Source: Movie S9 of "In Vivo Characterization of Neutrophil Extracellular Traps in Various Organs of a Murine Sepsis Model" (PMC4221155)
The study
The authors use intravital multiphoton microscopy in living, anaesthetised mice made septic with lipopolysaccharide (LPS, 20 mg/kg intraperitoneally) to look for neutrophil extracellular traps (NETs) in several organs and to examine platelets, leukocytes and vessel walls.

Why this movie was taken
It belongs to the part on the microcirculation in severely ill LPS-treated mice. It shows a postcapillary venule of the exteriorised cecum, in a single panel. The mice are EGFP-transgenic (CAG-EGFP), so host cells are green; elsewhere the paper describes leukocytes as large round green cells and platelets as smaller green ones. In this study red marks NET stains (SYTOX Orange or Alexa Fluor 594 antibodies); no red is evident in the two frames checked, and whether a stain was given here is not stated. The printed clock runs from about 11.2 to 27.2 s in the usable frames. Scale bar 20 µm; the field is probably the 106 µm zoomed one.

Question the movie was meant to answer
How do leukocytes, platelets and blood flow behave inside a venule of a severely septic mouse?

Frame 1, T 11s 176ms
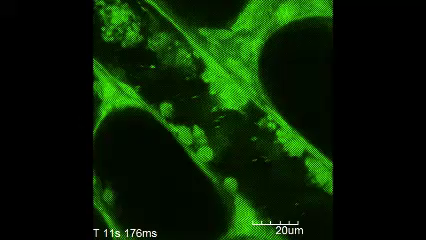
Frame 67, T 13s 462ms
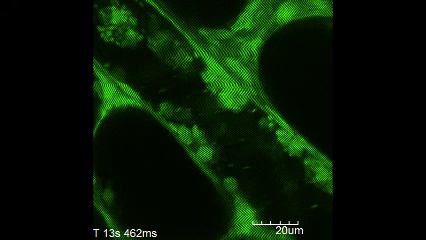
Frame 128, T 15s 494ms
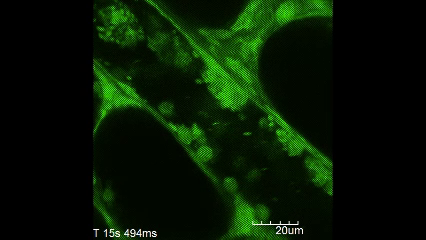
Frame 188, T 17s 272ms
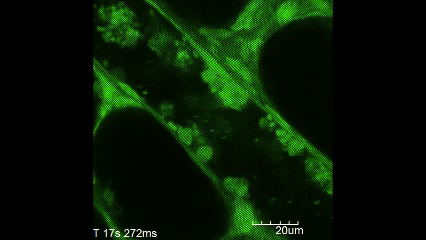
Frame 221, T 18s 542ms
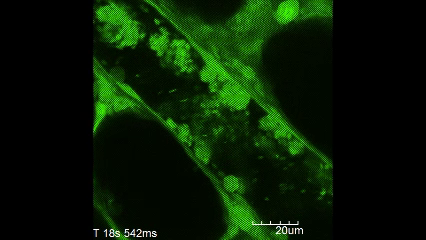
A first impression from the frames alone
Platelet streak tilt may record the direction and speed of blood flow. Seen: passing platelets in the open channel mostly appear as short, flattened streaks tilted the same way (higher toward the stromal-wall side), not aligned with the vessel axis. This holds at 11-18 s, 22.4 s and 24.6 s. Established: a particle crossing during a line-by-line scan is sheared in proportion to its velocity relative to the slow scan axis. Inference: if the slow scan runs from top to bottom, this tilt fits motion in the direction taken by the rolling leukocytes. It would then give an independent flow direction, and perhaps speed, on the far side of the obstruction, where the notes left direction unproven.

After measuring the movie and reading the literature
Tilted platelet streaks show which way blood flows
In one septic mouse vein partly filled by a platelet clump, passing platelets look flattened and tilted because the microscope scans line by line, and the distortion shows blood moving up-left on both sides of the clump, with only a rough idea of its speed.

No line scan or metadata exists, so speed is not validated, and everything here is one vessel in one movie.

The venule in Movie S9 holds a platelet-leukocyte clump, and the paper cites it for vessels that appear occluded. The question is whether tilted streaks in the open channel record flow.

The streaks are real. Among the 64 distinct images, dots seen only once are flattened and tilt right end up in 52 of 65 cases above-left of the clump and 52 of 62 below-right, before the focus change. Platelet-sized dots that stay put are round, and only 12 of 65 in the same period tilt that way. Later the tilt is weaker, 95 of 145 and 63 of 90. The alternate-line offset that makes the chevrons does not cause it, and shear-aligned platelets would lie on the other diagonal.

The scan direction could be recovered from the video. As focus changed, lower image bands changed almost one frame index earlier than upper bands, on both rise and fall, and software reversal flipped the sign. Undifferentiated signals disagreed between rise and fall, so this depends on the derivative test. A top-down scan with flattening and up-right tilt means motion up and left. One leukocyte tracked on the far side and one on the near side move that way, so the far-side direction, left open before, is also seen directly. Direct platelet tracking between images found nothing reliable, and its weak early peak pointed the other way.

Speed is inferred from streak height through a simulation. Early upper-left streaks fit 400-700 um/s and not 200 or below; early lower-right streaks fit roughly 75-500; late streaks do not exclude zero. Wrong-sign streaks, 13 of 65 and 10 of 62, are about what noise gives in one-way flow, but brief reversals, which the paper describes in such venules, are not excluded.

Elsewhere in the paper, S2, S6 and S8 have slow dots and no flattening, and S7 has strong flattening but no consistent tilt. Only flattening, not direction, repeats.

The principle is published: RVDM reads velocity and direction from distorted red cells in single frames, and two other papers describe the same distortion. What is left is a case: a venule shown as an example of occlusion still passes platelets in one prevailing direction, on one side probably faster than the paper's 50 um/s LPS mean. That the paper's tracking between images misses such platelets is inference. Repeating the scan rotated by 180 degrees, or an axial line scan, would settle it.

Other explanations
(a) Comb chevrons: against, same 72% on both row parities and after de-combing, static dots round; 3%. (b) Real shape or shear alignment: static dots lie along the vessel (+46 deg), streaks on the other diagonal; slow-flow S2, S6, S8 show none; 4%. (c) Flow down-right: against, top-down scan plus leukocyte tracks; 3%. (d) Intermittent to-and-fro flow, which the paper reports for LPS cecal venules: 13 of 65 and 10 of 62 early streaks have the other sign. Simulated one-way flow at 200-400 um/s gives 5-19% wrong-sign streaks by noise alone, against 20% and 16% seen, so brief reversals are neither needed nor excluded. (e) Late frames: slower flow, or small or out-of-focus dots; cannot be separated.

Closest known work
Nearest: PMC6048163 (opened), RVDM, 2018: uses distortion of red cells in a single multiphoton frame to get velocity and direction; warns that flow against the scan shrinks the image and hinders speed, which is this case. PMC4059650 (opened): red cells elongated with the scan, shorter against it, deformed in a 25 um vessel. PMC6610068 (opened): D_app = D*Vscan/(Vscan-V) for line scans. Kamoun 2010, PMC2921873: tried, not available. Same: the principle. Left as new: only its use on GFP platelets beside a clump in one septic venule.

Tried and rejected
Prior/next-frame similarity test for scan direction: uninformative (slope 0.014, sem 0.062). Closed-form speed from tilt (550-900 um/s, very wide intervals): rejected, because simulated tilt is nearly flat with speed. First simulation did not match static dot size; replaced. Centre-versus-edge speed: intervals overlap, not claimed. Platelet displacement between images in S9: no convincing peak; the weak early peak pointed down-right (dy +10, dx +6; height 2.9 against 99th percentile 2.4) and over all frames was near zero (-2,-2), so tracking does not confirm the speed or direction. Fitted speed higher upper-left than lower-right: not claimed.

